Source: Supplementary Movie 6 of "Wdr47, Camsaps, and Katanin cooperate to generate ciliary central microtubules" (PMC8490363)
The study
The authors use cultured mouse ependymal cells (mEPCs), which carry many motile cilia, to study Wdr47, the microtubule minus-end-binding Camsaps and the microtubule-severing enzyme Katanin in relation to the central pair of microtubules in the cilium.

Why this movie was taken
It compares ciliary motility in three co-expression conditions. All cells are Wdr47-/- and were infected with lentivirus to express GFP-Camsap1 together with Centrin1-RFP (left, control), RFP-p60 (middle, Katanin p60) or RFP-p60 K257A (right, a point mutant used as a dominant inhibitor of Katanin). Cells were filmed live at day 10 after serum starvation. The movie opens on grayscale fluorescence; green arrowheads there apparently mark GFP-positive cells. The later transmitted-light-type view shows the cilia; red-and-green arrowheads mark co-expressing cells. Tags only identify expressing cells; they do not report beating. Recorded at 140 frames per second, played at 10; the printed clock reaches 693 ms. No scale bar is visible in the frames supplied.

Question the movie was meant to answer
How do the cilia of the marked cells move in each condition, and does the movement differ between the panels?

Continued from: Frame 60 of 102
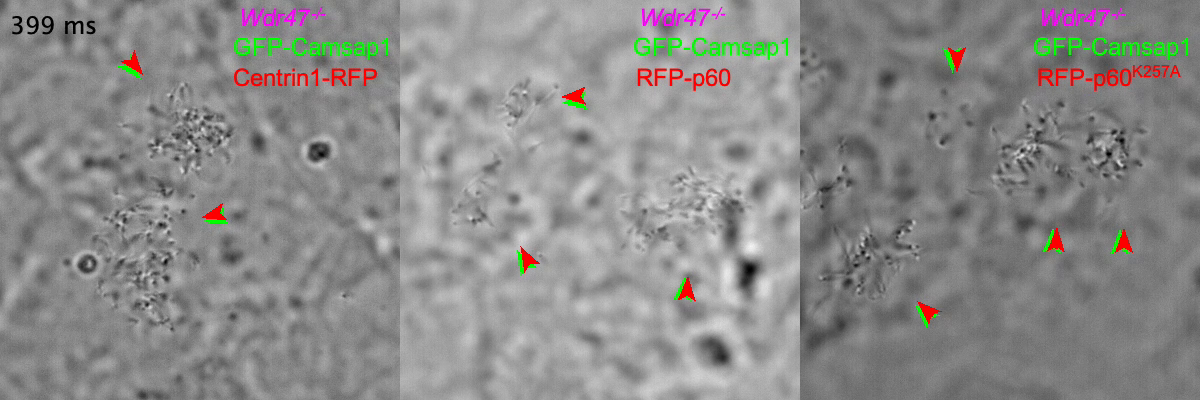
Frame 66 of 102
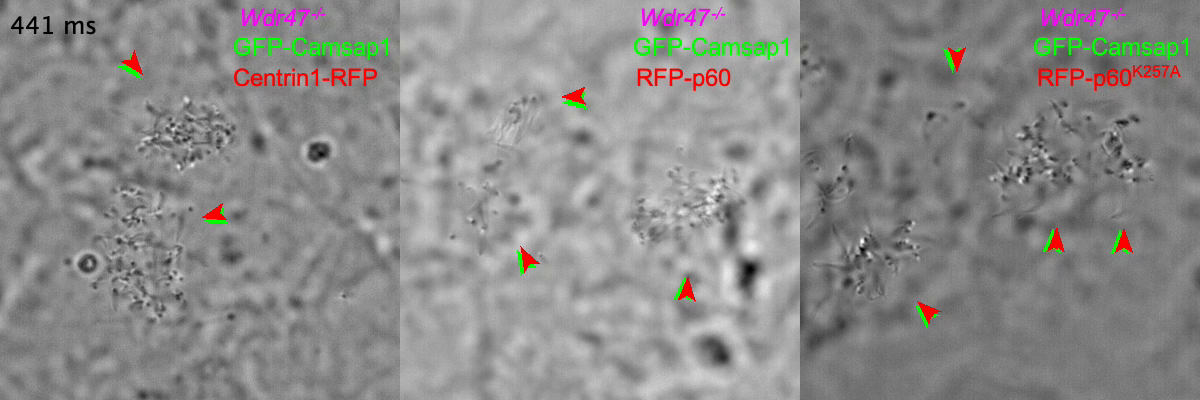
The left of the paired K257A cells runs through its outward phase again. Its cilia reach sideways by about 406-413 ms, spread into long curved shafts on several sides near 420 ms, and end as a dense field of probable tips at 441 ms. Its right neighbour opens from a rounded field and separates into two clumps by 427-441 ms, about one cycle after its previous split. Dyneins in both cells therefore still drive large, regular bends despite the inhibitory p60.

The uppermost K257A cell shows the return side of the stroke clearly: its lower cilium is drawn out as a shaft at 413-420 ms, then its tip turns at the far end and travels back along the other side by 441 ms. Rotation also reaches the otherwise quiet lower-left K257A tuft, where one cilium moves over the top of its path by about 420 ms and down the far side by 441 ms.

The isolated control cilium stays parked at the outer end of its line throughout. In the control, the upper tuft fans out near 420 ms and begins to tighten, while the lower extends shafts and returns mostly to tips. The best-ciliated p60 cell opens its band by 413-420 ms, and the upper p60 tuft uncurls into near-parallel shafts.

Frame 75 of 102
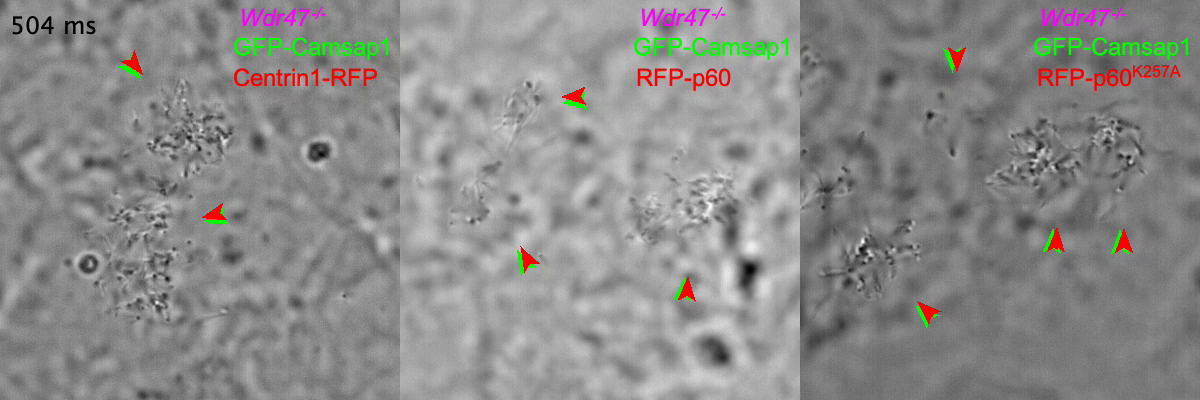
Rotation is now established in a third marked K257A tuft. In the lower-left tuft, the cilium that went over the top of its path runs back along the bottom by about 476 ms and up the near side by 504 ms, closing a clockwise circuit in roughly 140 ms. It is slower and smaller than the strokes of the paired cells, but is the same kind of movement. In the uppermost K257A cell, the upper tip closes its fourth loop at about 448 ms and the lower tip its fifth at about 480 ms, then swings out into an arc and a nearly straight shaft by 504 ms as a new lap begins.

The left of the paired K257A cells gathers at about 448-462 ms, sends long shafts outward at 469-483 ms, and is drawing its tips toward an oblique row again by 504 ms. Its right neighbour merges its clumps into a rounded field by 462-476 ms and separates again by 504 ms.

In the control, the isolated cilium sweeps inward at 448-462 ms, dwells, and starts back by 497-504 ms over the same line. The upper tuft is compact near 462-469 ms, keeping its 100 ms rhythm, and then fans out. The best-ciliated p60 cell forms its band near 462 ms and then opens, while the upper p60 tuft curls.

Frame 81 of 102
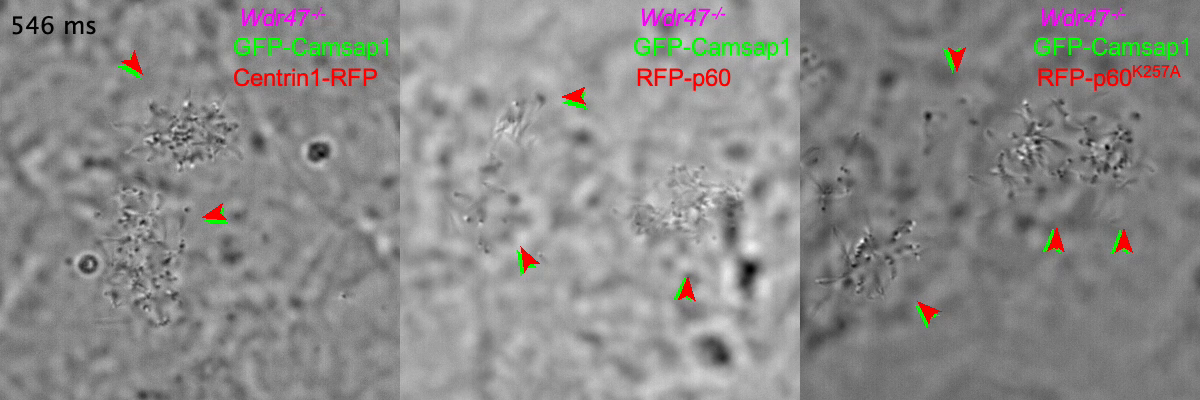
The left of the paired K257A cells gathers and reopens within these 42 ms. Its tips form a dense oblique row by about 511-525 ms, then shafts radiate on several sides of a central cluster by 532-546 ms, the outward phase, with a few tips ringing it. Its right neighbour merges two clumps into a ring-like array around a dark centre by 546 ms. The left cell has therefore pulled ahead of its neighbour by about a quarter of a cycle compared with the first 400 ms, so the pair are at most loosely coupled.

In the uppermost K257A cell, the lower shaft seems to fade by 525-532 ms, but its tip can be followed back along the opposite side to its starting end by 546 ms. The fading is the part of the circle in which the cilium points toward the viewer or leaves focus.

The isolated control cilium is back at its outer end by 511-518 ms and stays there. In the Centrin1 control, the lower tuft tilts into shafts near 518 ms and returns to tips, while the upper sweeps sideways before tightening.

The best-ciliated p60 cell forms its oblique band by 525-539 ms, then opens by 546 ms, while the upper p60 tuft's loop straightens into near-parallel shafts.

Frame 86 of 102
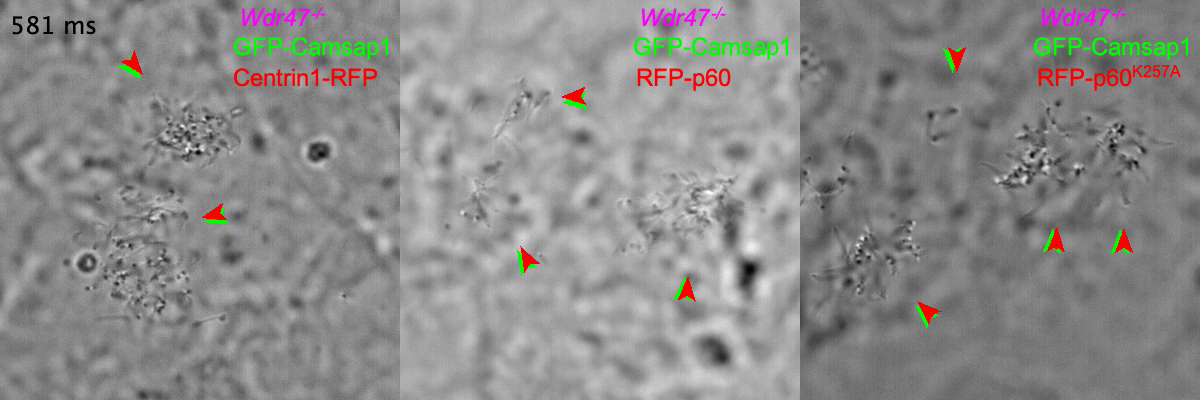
The left of the paired K257A cells reaches its gathered phase again: the shafts radiating at 546 ms shorten, and most of its cilia form a dense, oblique row of short shafts and probable tips by 574-581 ms, with long shafts only at a few edges. This comes about 65 ms after the last row, so its dyneins keep cycling at about 70 ms per beat despite the inhibitory p60. Its right neighbour forms a compact, ring-like field at 553-560 ms, then separates into two clumps by 574-581 ms, with a few shafts reaching outward.

In the uppermost K257A cell, the upper tip closes its fifth clockwise loop by about 560 ms. The lower one comes round as sideways shafts at 560-567 ms and a bent one at 581 ms, starting its next lap, so the route between its successive arcs is a circuit and not a hidden reversal.

The isolated control cilium waits at its outer end until about 574 ms and begins its inward stroke at 581 ms. The upper control tuft tightens by 567 ms, about 100 ms after its last compact phase, while the lower tuft's cilia separate into two groups.

The best-ciliated p60 cell spreads, then begins drawing into oblique shafts, while the sparse p60 tufts narrow.

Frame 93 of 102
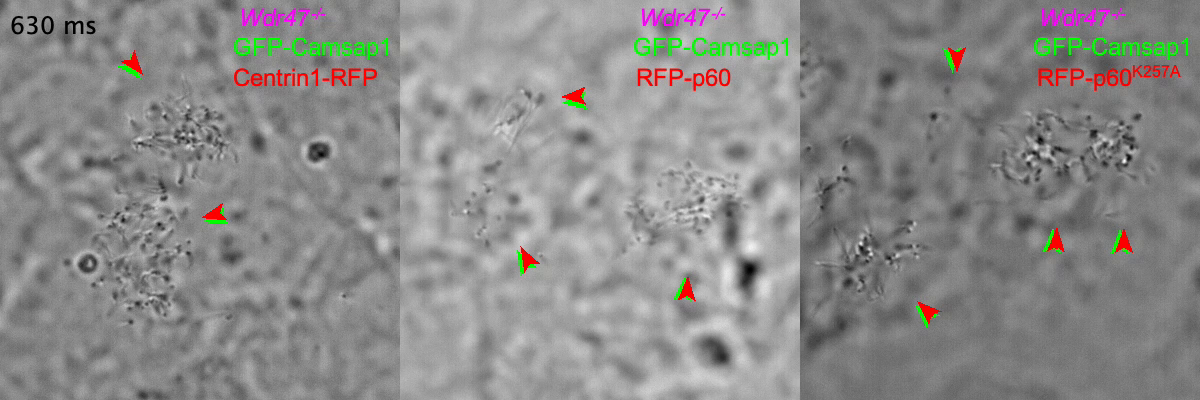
The paired K257A cells complete another cycle. The left cell's oblique row breaks up by 595-602 ms and its cilia re-form a central cluster, with long shafts radiating on several sides, by about 616 ms, one cycle of roughly 70 ms after a similar array. Its right neighbour merges two clumps into a ring-like field by 623-630 ms, so dynein cycling stays regular despite the inhibitory p60.

In the uppermost K257A cell, the lower shaft straightens by 595-602 ms, and its tip then turns back along the other side of its ellipse, as in every earlier lap. Below the right of the paired cells, a faint shaft turns from steep to oblique by 595-602 ms and then nearly sideways as it shortens. That turning suits rotation too, though here overlapping neighbours could mimic it.

The isolated control cilium sweeps inward by 588-595 ms, dwells with its shaft curved, and swings out again by 623-630 ms on its single line. In the Centrin1 control, the upper tuft fans sideways and the lower refills its gap, each at its own pace of about 102 and 115 ms.

The best-ciliated p60 cell forms its band by 595-602 ms and opens by 616-630 ms, while the lower sparse tuft scatters into tips. Tempo varies from cell to cell; it is the path of each stroke that differs between control and K257A cilia.

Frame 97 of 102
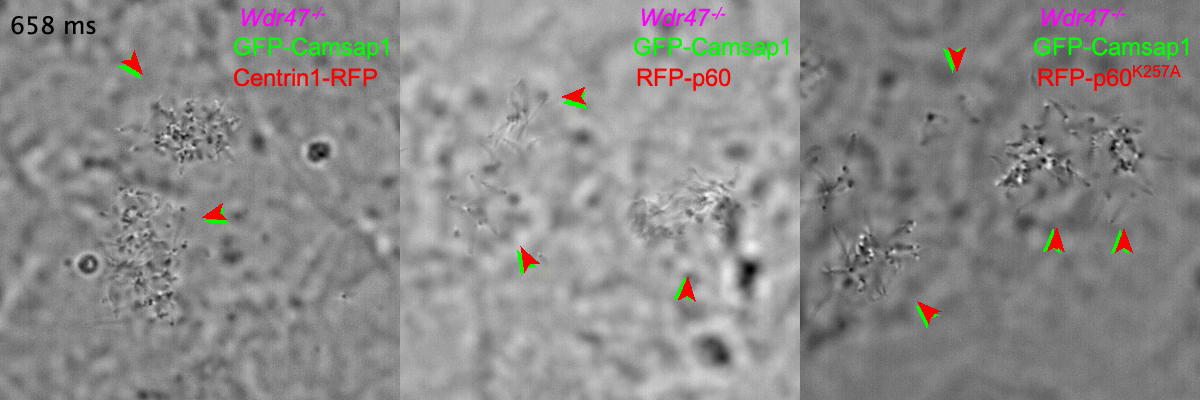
The faint cilia below the right K257A cell now show a return. The short sideways shaft of 630 ms swings back through oblique, and by 644-651 ms long, steep shafts stand there again, roughly 50 ms after the last steep phase. At least two lie side by side, so the turning I assigned to one shaft may have mixed neighbours, and for these cilia the path stays unclear.

Other K257A cilia leave less doubt. In the uppermost cell, the lower tip travels back along the return side of its ellipse to the near end by 658 ms, and in the lower-left tuft the slowly looping cilium is back at the near side of its circuit, about 150 ms after it last passed. The left of the paired cells re-forms its dense oblique row by 651-658 ms, about 70 ms after the previous one, while its right neighbour separates into a fainter group and a ring of probable tips by 658 ms.

The isolated control cilium is back at the outer end of its line by 637 ms and holds there. In the control, the upper tuft tightens into tips. The best-ciliated p60 cell draws into its band by 651-658 ms, and the upper p60 tuft curls.

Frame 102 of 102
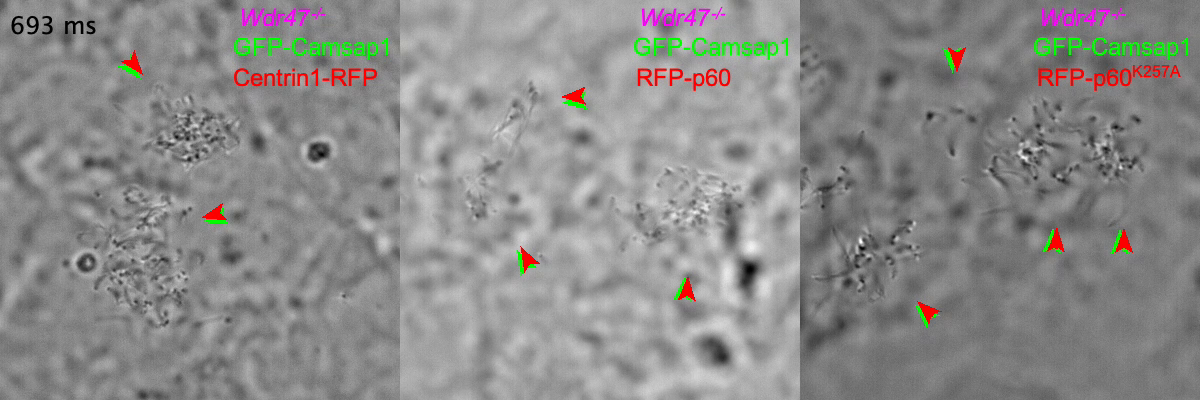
The cilia end the movie as they have moved throughout: circling in K257A cells and swinging in narrow, back-and-forth paths in the control. In the uppermost K257A cell, the lower tip completes its seventh clockwise ellipse near 675 ms and the upper tip its sixth loop shortly after, with no reversal by either. The left of the paired K257A cells holds its oblique row until about 665-672 ms, then spreads into a radial array with long curved shafts by 686-693 ms. Its right neighbour splits by 665-672 ms and regroups by 693 ms, while a tip at its outer margin makes its eighth circuit.

The isolated control cilium waits at its outer end and starts a new inward stroke only at about 686-693 ms, on the same line as before. The lower control tuft splits into two groups with curved shafts, about 110 ms after its last such split, which fits its rhythm of about 115 ms.

The best-ciliated p60 cell opens its band by 679-693 ms, and the upper p60 tuft uncurls into near-parallel shafts. Both tufts sweep mostly along elongated paths, unlike the looping lower sparse p60 tuft.

Dyneins thus work in all three conditions, but the inhibitory p60 goes with rotation. Loss or failure of the central pair is the likely reason; no axoneme is resolved here to show it.

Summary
Ependymal cilia bend when axonemal dyneins slide the outer doublets, while the central pair helps keep the stroke planar. The opening stills show varied transgene expression, with Centrin1-RFP marking probable basal-body patches in the control. By 0 ms all marked cells carry cilia, and by 28 ms cilia move in every condition, so doublet sliding works without Wdr47. What differs is the path. In the uppermost K257A cell, two well-separated tips trace closed, clockwise loops, about six and seven laps by 693 ms at 112 and 97 ms per lap. Closed loops also appear at the margins of the paired K257A cells and, more slowly, in the lower-left tuft. In the control, an isolated cilium swings in and out along one line every 125 ms or so, and most cilia in both tufts sweep narrow, elongated paths. Two p60 tufts also sweep elongated paths, but cilia of the lower sparse p60 tuft loop. Tempo varies by cell: about 102 and 115 ms in the control tufts, 72 ms in the best-ciliated p60 cell, 70-80 ms in the paired K257A cells.

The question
The movie largely answers this. Cilia move in all conditions, but with Camsap1 plus Centrin1 they beat mainly back and forth, with added p60 mainly so, and with Camsap1 plus p60 K257A many rotate. Evidence is the retraced line of the control cilium (63-133 ms and four later cycles) against the closed ellipses in the uppermost K257A cell (0-98 ms onward). Completed loops that could be followed are nearly all clockwise in the K257A cells. The exception is the lower sparse p60 tuft, which loops too. In companion recordings from the same study, Wdr47+/+ and Wdr47+/- cilia sweep elongated paths while Wdr47-/- cilia trace rings, so the control here looks rescued and the K257A cells look like uncorrected mutants. Other work proposes that Katanin supplies the microtubule seeds that Wdr47 and Camsaps stabilise to build the central pair (PMC12979858). Rotation with K257A fits Camsap1 needing Katanin activity to do this, but central pairs are not seen, and only a few cells per condition are shown.

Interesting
1. Rotating cilia on one K257A cell turn the same way, but at different rates (97 and 112 ms per lap). The shared handedness probably reflects the fixed handedness of the doublets and dyneins, while rate is set cilium by cilium. I am confident of the observation, moderately so of the cause. Tracking tips in many sparse cells, with electron microscopy of the same cilia, would test it.

2. The paired K257A cells keep nearly the same offset for about 400 ms, then the left pulls ahead by about a quarter of a cycle, and the two control tufts drift apart by half a cycle over the movie. Neighbouring cells are thus at most weakly coupled. I am fairly sure of the drift, unsure of the coupling. Raising medium viscosity, or longer recordings, would test this.

3. The lower sparse p60 tuft loops while its neighbours sweep back and forth, and the lower-left K257A tuft moves slowly. Transgene dose or maturity could explain both. I am fairly sure of the difference, unsure why. Stroke path could be scored against GFP and RFP intensity, then the same cells checked by electron microscopy for central pairs.

